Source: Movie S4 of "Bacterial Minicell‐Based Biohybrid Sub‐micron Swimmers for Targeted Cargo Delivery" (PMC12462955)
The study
The authors isolate minicells, chromosome-free, non-dividing spheres about 400 nm across that bud from the poles of E. coli MG1655 lacking the minCDE operon. The parent strain was evolved for motility and displays biotin on its surface. They test the minicells as swimming drug carriers that can be coupled to magnetic nanoparticles.

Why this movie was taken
It belongs to the tests of how drug loading time relates to swimming. Biotinylated minicells were incubated with the anticancer drug doxorubicin (40 µg/mL in the text) for different times, at 30 °C in saline, then washed. Swimming was filmed in a microchannel on an inverted optical microscope with a 100x oil objective. The image is greyscale transmitted light, with no fluorescent marker shown; minicells appear as small dots. After a title card, clips carry a label "at t = ..."; the last reads 48 h. The paper analyses loading times of 1, 2, 4, 8, 16, 24 and 48 h; which of the earlier ones appear here is not certain. The label gives loading time, not time within the clip. Playback is marked 1x. Scale bar 5 µm.

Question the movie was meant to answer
How do minicells move after different lengths of incubation with doxorubicin?

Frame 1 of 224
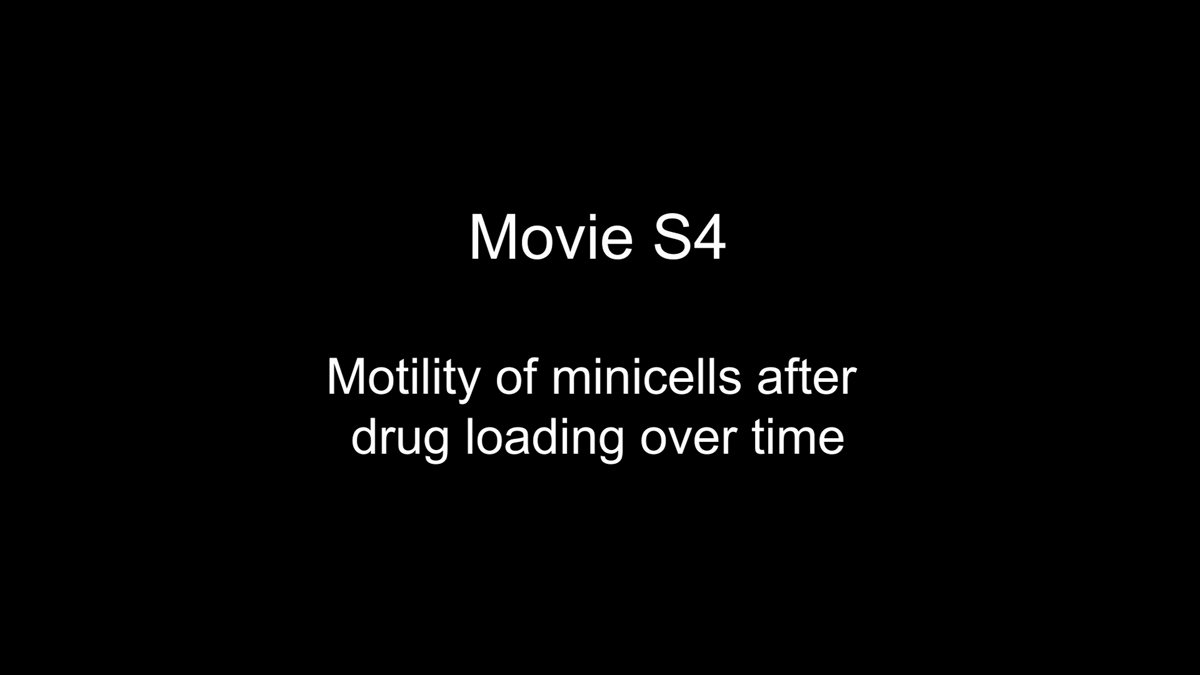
A minicell forms when an E. coli cell lacking MinCDE divides near a pole, pinching off a sphere about 400 nm across with envelope, cytoplasm and ribosomes but no chromosome. It cannot divide or transcribe chromosomal genes, so it largely lives on inherited proteins and energy reserves. If it inherits a flagellum, the proton gradient across its inner membrane can turn the motor, and the rotating filament pushes it forward. In water, a sphere this small should diffuse at roughly 1 µm²/s and lose its heading within tens of milliseconds, although trailing flagella would steady it. Swimming therefore has to be told apart from Brownian jiggling by sustained, directed runs.

The experiment asks whether motility survives longer doxorubicin loading. The drug's classic target, chromosomal DNA, is absent, so any loss of swimming would more likely come from membrane effects, efflux cost or falling proton-motive force. Hours in saline, probably with little fuel, could also run the motors down without any drug effect, so loading time and ageing are entangled unless unloaded controls are compared.

No minicells are in view yet: the title card only announces motility after drug loading, so their state of motion is still unknown.

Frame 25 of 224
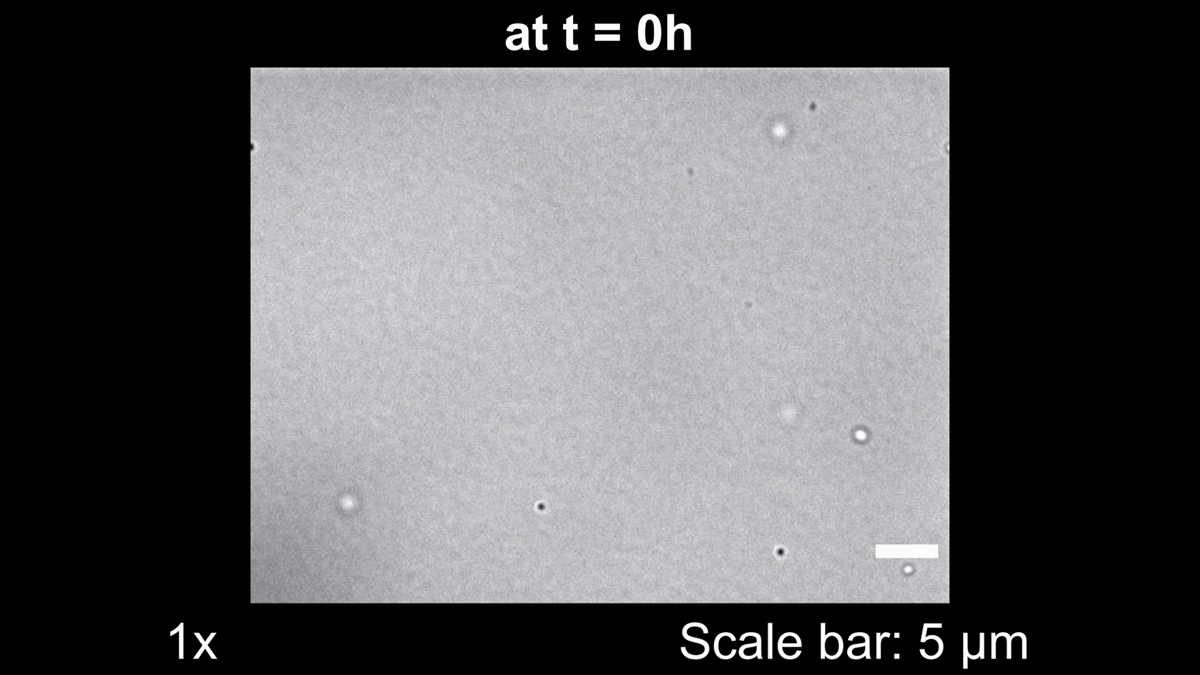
The minicells at 0 h give the baseline: doxorubicin has had essentially no time to cross the envelope, so any swimming here would reflect motors and energy reserves inherited from the parent cell. In E. coli generally, the outer membrane slows doxorubicin entry and the AcrAB-TolC pump exports it, so loading should be gradual.

About ten minicells lie singly across a field roughly 55 µm wide. Most are round and none is clearly rod-shaped, which suggests that purification removed most of the dividing parent cells. Some appear dark and compact, others bright or faint; this mostly reflects their depth relative to focus, not drug content or viability. The minicells are therefore probably spread through the fluid instead of all resting on the glass, and they show no obvious clumping. Which of them have working flagella is still unknown, because this is the first view and displacement cannot yet be measured.

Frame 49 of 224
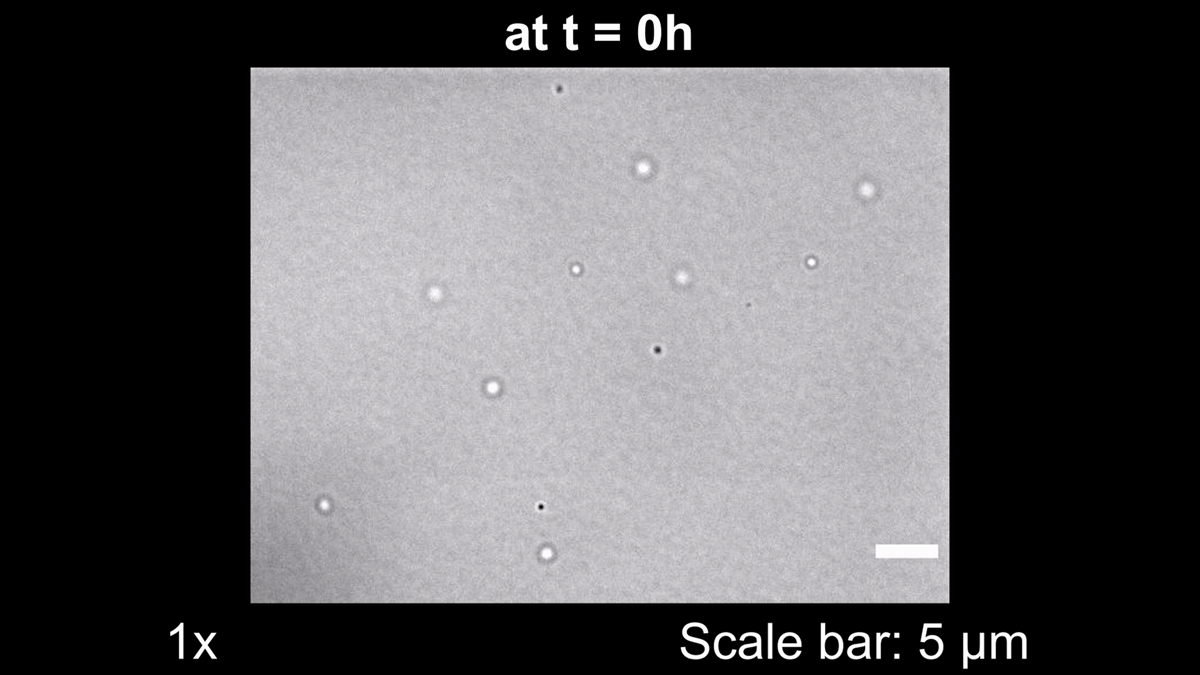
Most unloaded minicells are swimming, so they still have working flagellar motors and enough proton-motive force to turn them. At least eleven make directed runs at the same time. One in the upper right follows a gently bending path of about 23 µm toward the lower left, another crosses the lower field leftward for some 37 µm, and one near the lower-left corner moves about 16 µm the opposite way. Others head upward, or diagonally down from the upper corners. Random walks would rarely hold a heading this long, and a single bulk flow would not carry neighbours in opposing directions; a trailing filament or bundle probably steadies these small bodies.

Not every minicell swims even before loading. A faint one in the upper half only jiggles, ending where it began, and probably never inherited a working flagellum. Pace also varies several-fold between swimmers, perhaps because they inherited different numbers of filaments or stator units.

Some swimmers turn from dark to bright as they travel, which fits movement through depth. Two dots never move: the dark one may be a minicell stuck to the glass, and the fainter one could be debris. Absolute speeds cannot be calculated without the frame interval.

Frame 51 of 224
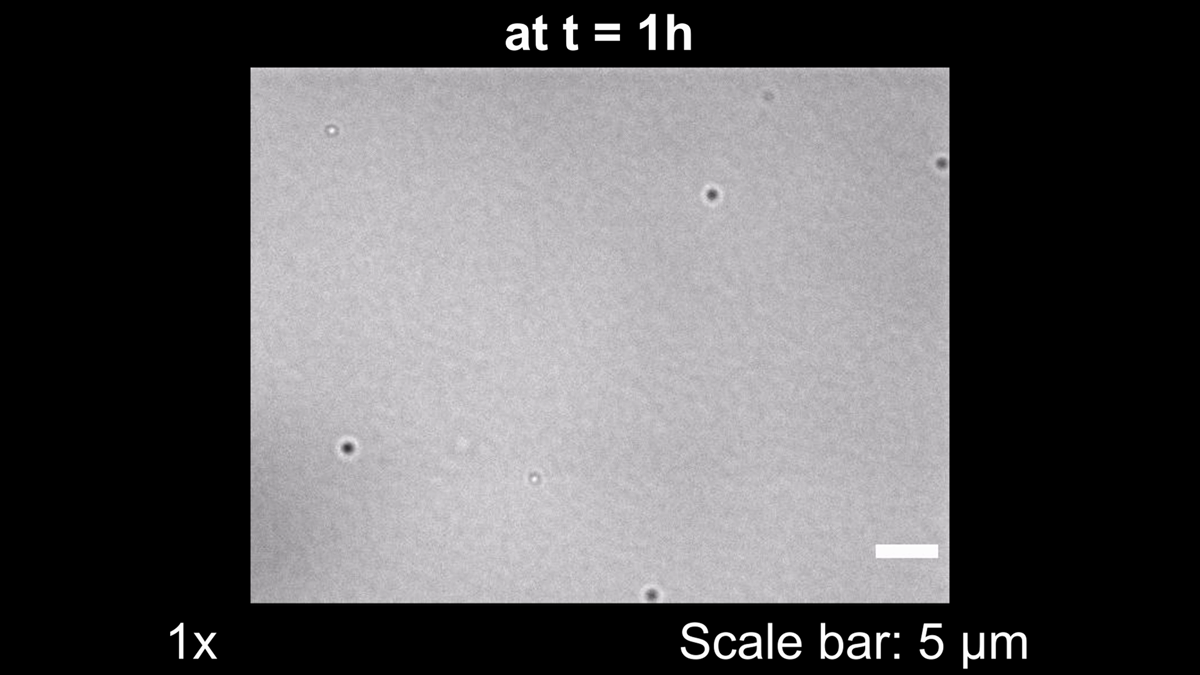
The minicells have now had one hour with doxorubicin, probably enough for some drug to cross the envelope. Doxorubicin is a positively charged amphiphile, so the inside-negative membrane potential should help draw it in. With no chromosome to bind, it may settle on RNA and on anionic lipids such as cardiolipin, which other work found enriched in E. coli minicells. AcrAB-TolC export spends the same proton-motive force that turns the flagella, so loading could slow swimming without any direct damage to the motor.

About six minicells are clear and still lie as separate round bodies, with no evident clumps or swelling, so loading has not grossly disrupted those in view. The lower count than at 0 h does not show lysis, because this is a new clip and the dots cannot be matched between samples. Most here are dark with a pale rim, reflecting focal depth and not drug uptake. Motility at 1 h is still unknown until their displacement can be followed.

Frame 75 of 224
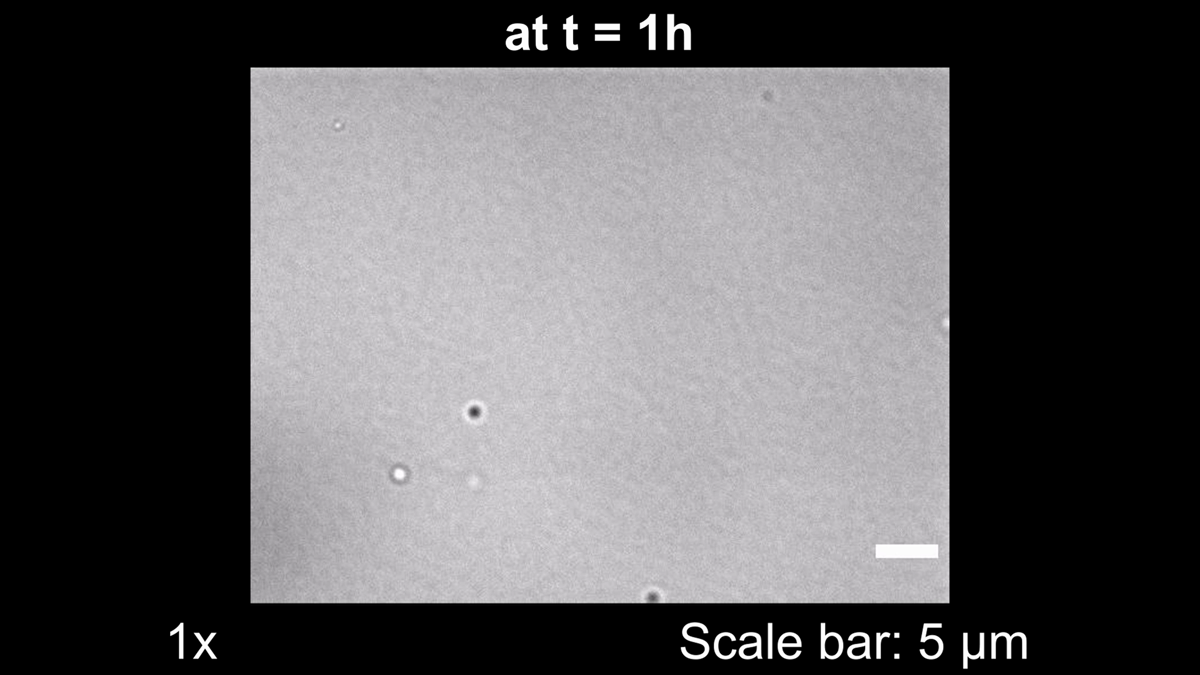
At least four minicells still swim after an hour with doxorubicin, so some keep enough proton-motive force to drive flagella despite any drug entry and efflux cost. Two leave early: one runs straight out across the lower edge, another across the upper edge. A third then enters from the lower edge and sweeps about 14 µm along a curve, going from dark to bright as it changes depth. A fourth runs about 13 µm toward the upper left, then doubles back for some 6 µm. That turn could be a motor switching rotation, as in an E. coli tumble, or rotational diffusion overcoming a weak steering bundle. The opposite exits and diverging paths argue against bulk flow.

By contrast, the upper-left minicell wanders within about 2 µm while shifting through focus, as expected of Brownian motion without effective propulsion, and a faint bright one below centre-left strays only about 3 µm. They may simply have inherited no working flagellum, so drug damage need not be invoked, especially as a jiggling minicell was already present before loading. The dark dot at the lower edge and the faint upper-right one stay put, probably stuck cells or debris. The swimmers' pace lies within the 0 h range, but with so few a modest slowing cannot be ruled out.

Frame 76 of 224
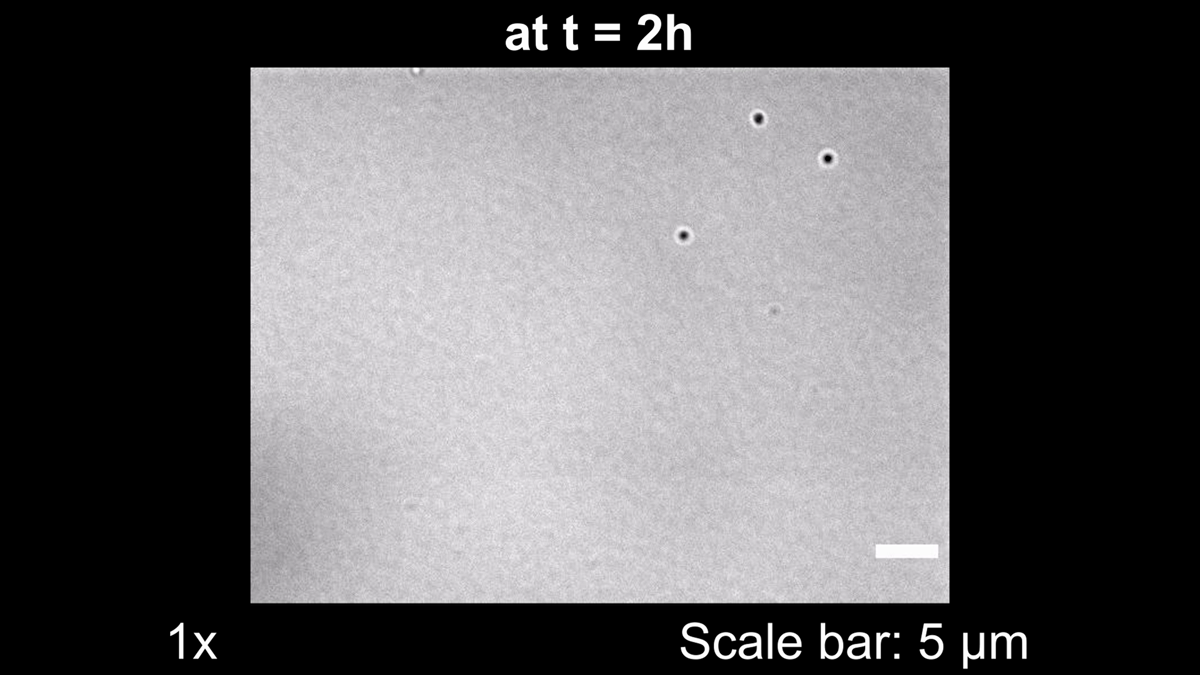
The minicells have now had two hours with doxorubicin, so more drug has probably crossed the envelope, though nothing here measures uptake. Longer exposure adds a possible route to slowing: in other systems the drug's quinone group takes electrons from respiratory enzymes and passes them to oxygen. If that happens here, it could divert electrons from proton pumping and weaken the drive on the flagellar motors while the minicell still looks intact.

Three minicells are distinct, separate and compact, with no swelling or clumping to suggest gross envelope failure. The uppermost looks slightly oval, which could be a real shape difference or blur from movement during the exposure. A fainter dot and one cut off by the upper edge may be minicells away from focus or debris.

The 1 h swimmers have not left or lysed; this is a new sample, and so few cells cannot show a trend. Motility at 2 h is still unknown.

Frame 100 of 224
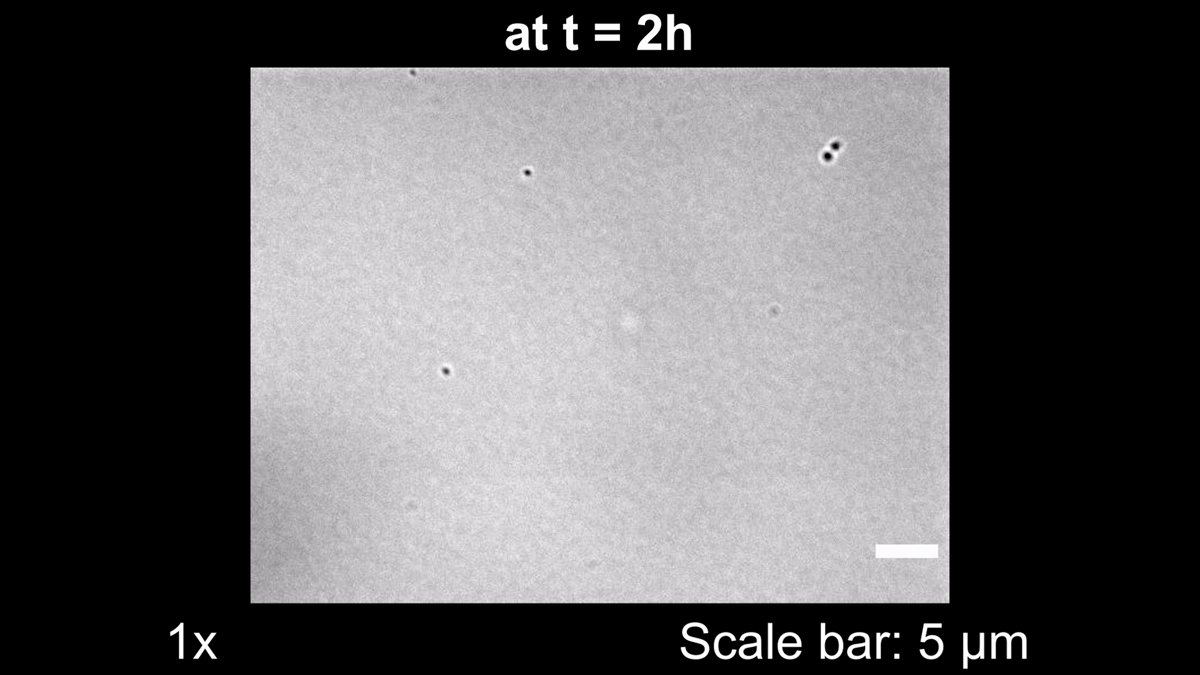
At least four minicells swim after two hours of doxorubicin loading, so their flagellar motors still have usable proton-motive force, and any diversion of electrons by the drug has not stopped them. One swims steadily about 22 µm along a gently bent path toward the lower left, while three enter from the upper edge at different times and head downward or to the lower right. One of these, out of focus, covers ground nearly twice as fast as the steady swimmer, perhaps reflecting different inherited flagella or energy reserves.

The oval minicell lingers almost in place, then creeps about 5 µm toward the upper left and leaves through the upper edge. That slow but persistent heading suggests weak propulsion, although diffusion contributes. It looks oval while almost still and rounder at other moments, so a slightly elongated body changing its tilt seems likelier than motion blur.

The last of the three entering swimmers comes in just as the oval one departs, so they are different cells. It runs to the lower right and ends beside a minicell that has stayed put, probably stuck to the glass; a chance crossing fits as well as adhesion. The minicell at the upper edge only jiggles, and the motionless faint dot is probably debris.

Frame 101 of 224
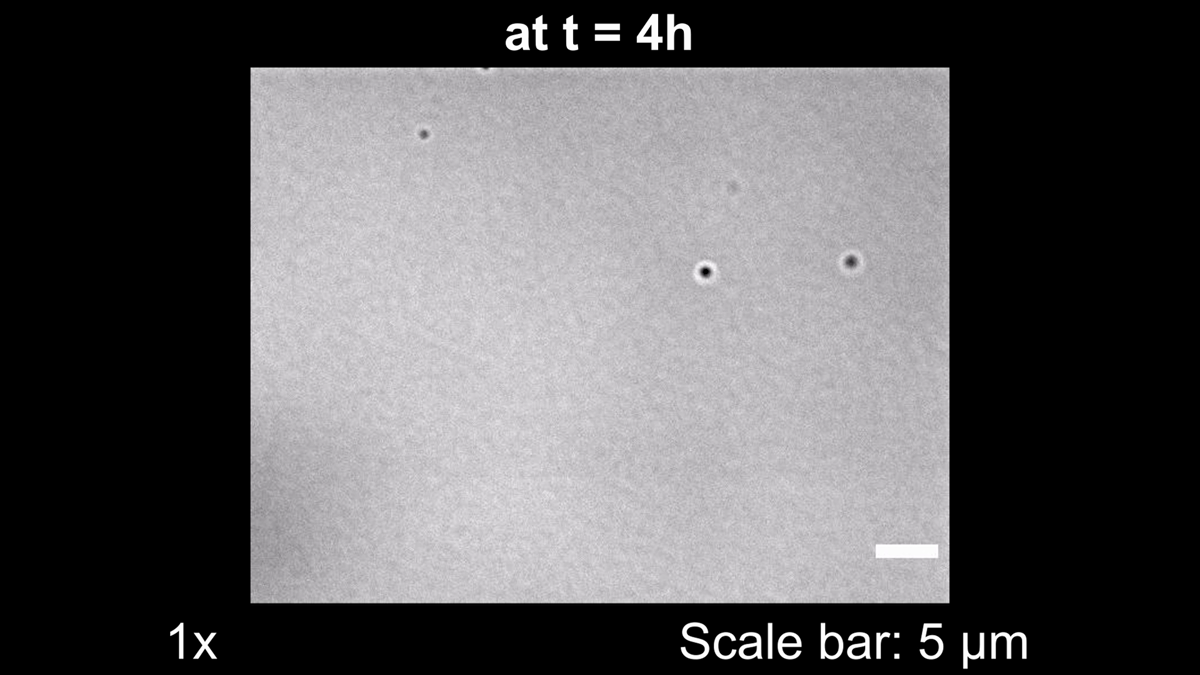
Four hours into doxorubicin loading, the minicells are probably approaching a balance in which drug drawn in by the membrane potential is matched by drug pumped out, although nothing here measures either flux. That balance depends on the energy supply: if reserves run down in saline, AcrAB-TolC would export less, and retained drug could strain respiration further. In E. coli, flagellar motor speed rises roughly in proportion to proton-motive force, so a gradual energy loss should first appear as slower swimming and only later as arrest.

Three distinct minicells lie apart, round and compact, with no swelling or clumping, so their envelopes show no gross failure. Their differing contrast and pale rims fit different focal depths. A fourth is cut off by the upper edge, and a fainter dot could be a minicell away from focus or debris.

This is a new sample, so the touching pair at 2 h has not separated. Motility at 4 h is still unknown.

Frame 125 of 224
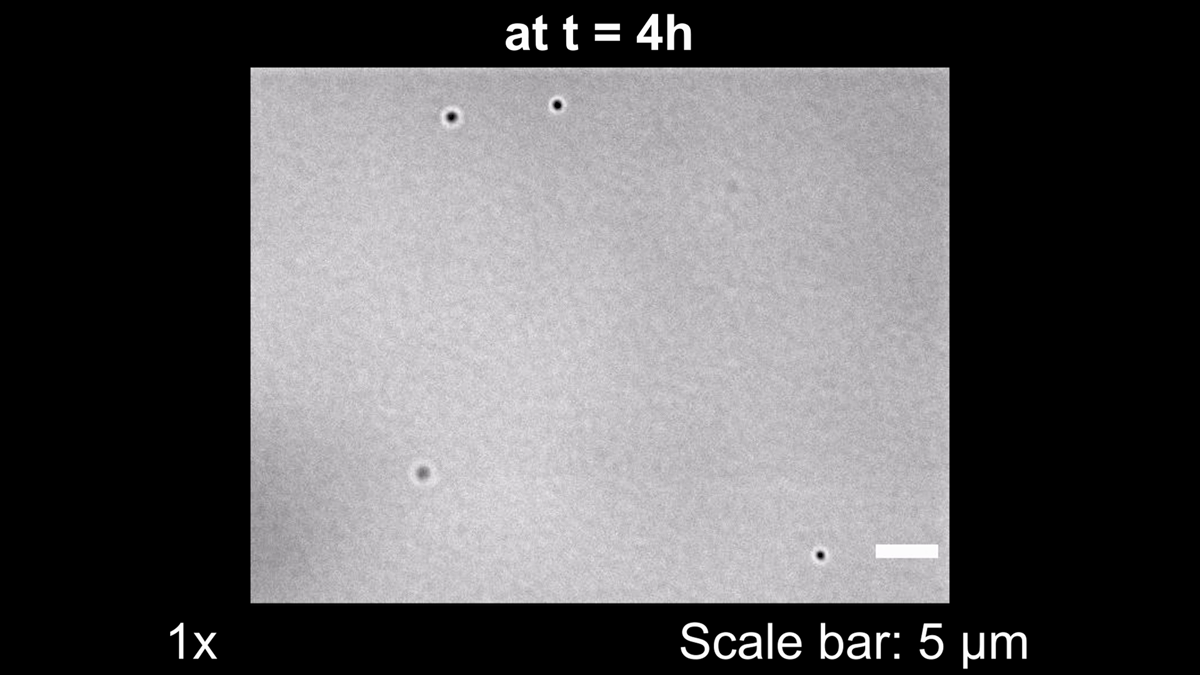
At least five minicells swim vigorously after four hours with doxorubicin, so any energy lost to drug export or disturbed respiration has not stalled their motors. One swims about 13 µm toward the lower left on a nearly straight course, turning from bright to dark as it changes depth. If the clips share a frame rate, the fastest here outpace the 1 and 2 h swimmers, so the gradual slowing I raised is not evident in this small sample.

Two others cross at the right without sticking. One continues to the lower right and leaves. The other swings round a half-loop and back to the left, turns upward, nearly halts, then runs about 19 µm downward. A motor switch or a loosened flagellar bundle could cause that pause and turn; the loop could come from torque near a wall or from a filament pulling off-centre.

Near the upper edge a single minicell shuttles back and forth: it runs about 6 µm rightward, returns about 8 µm, then runs about 12 µm rightward again along nearly the same line. Such retracing is hard to get from rotational diffusion alone and fits motor reversal better. A second enters above it late and heads to the lower left. These headings argue against bulk flow. The faint dot never moves, so debris now seems likelier than an out-of-focus minicell.

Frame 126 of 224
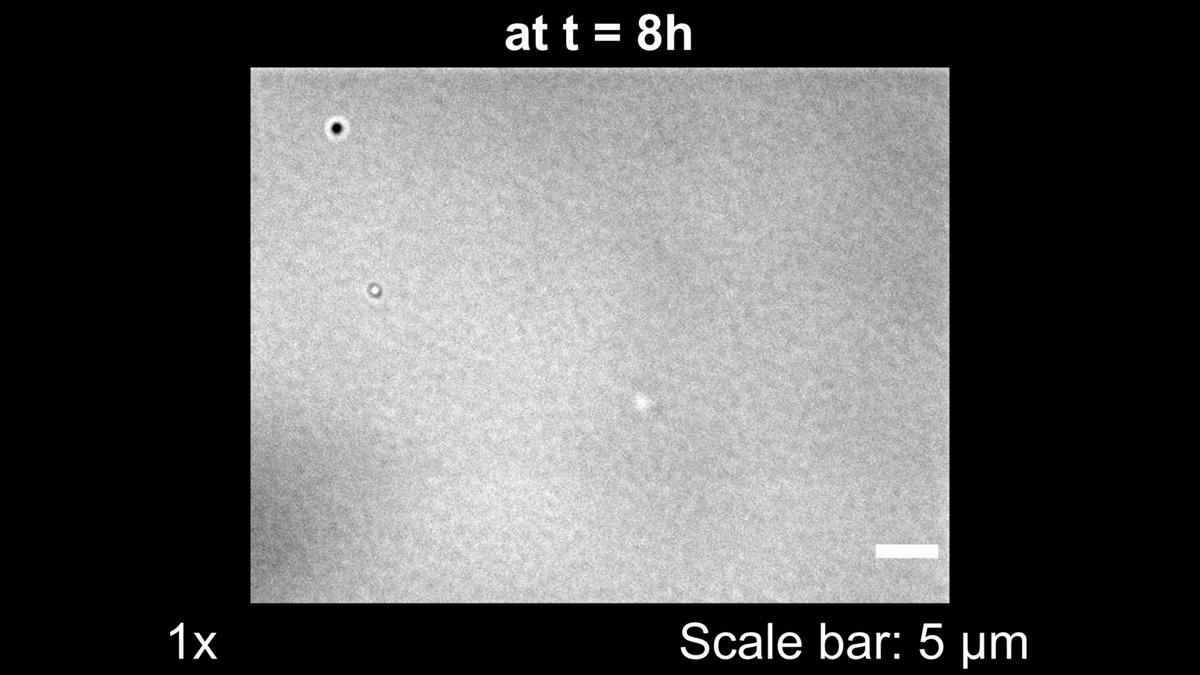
Eight hours into doxorubicin loading, the minicells face a problem of upkeep as well as energy. In E. coli most mRNAs last only minutes, so without a chromosome they probably can no longer make new stator, respiratory or efflux-pump proteins. Motor stator units normally exchange with a pool in the membrane, which may buffer some wear, but proteins damaged by drug-driven redox chemistry or simple ageing could not be replaced. Swimming at this stage would therefore show that the inherited machinery is durable.

Three minicells lie well apart: one dark with a pale rim, one with a bright centre inside a dark ring, and one a blurred bright spot. These patterns fit three different focal depths, so at least some minicells are probably suspended in the fluid. None shows obvious swelling or clumping, although the blurred one cannot be judged well.

This is a new sample, so the low count does not show lysis. Motility at 8 h is still unknown.

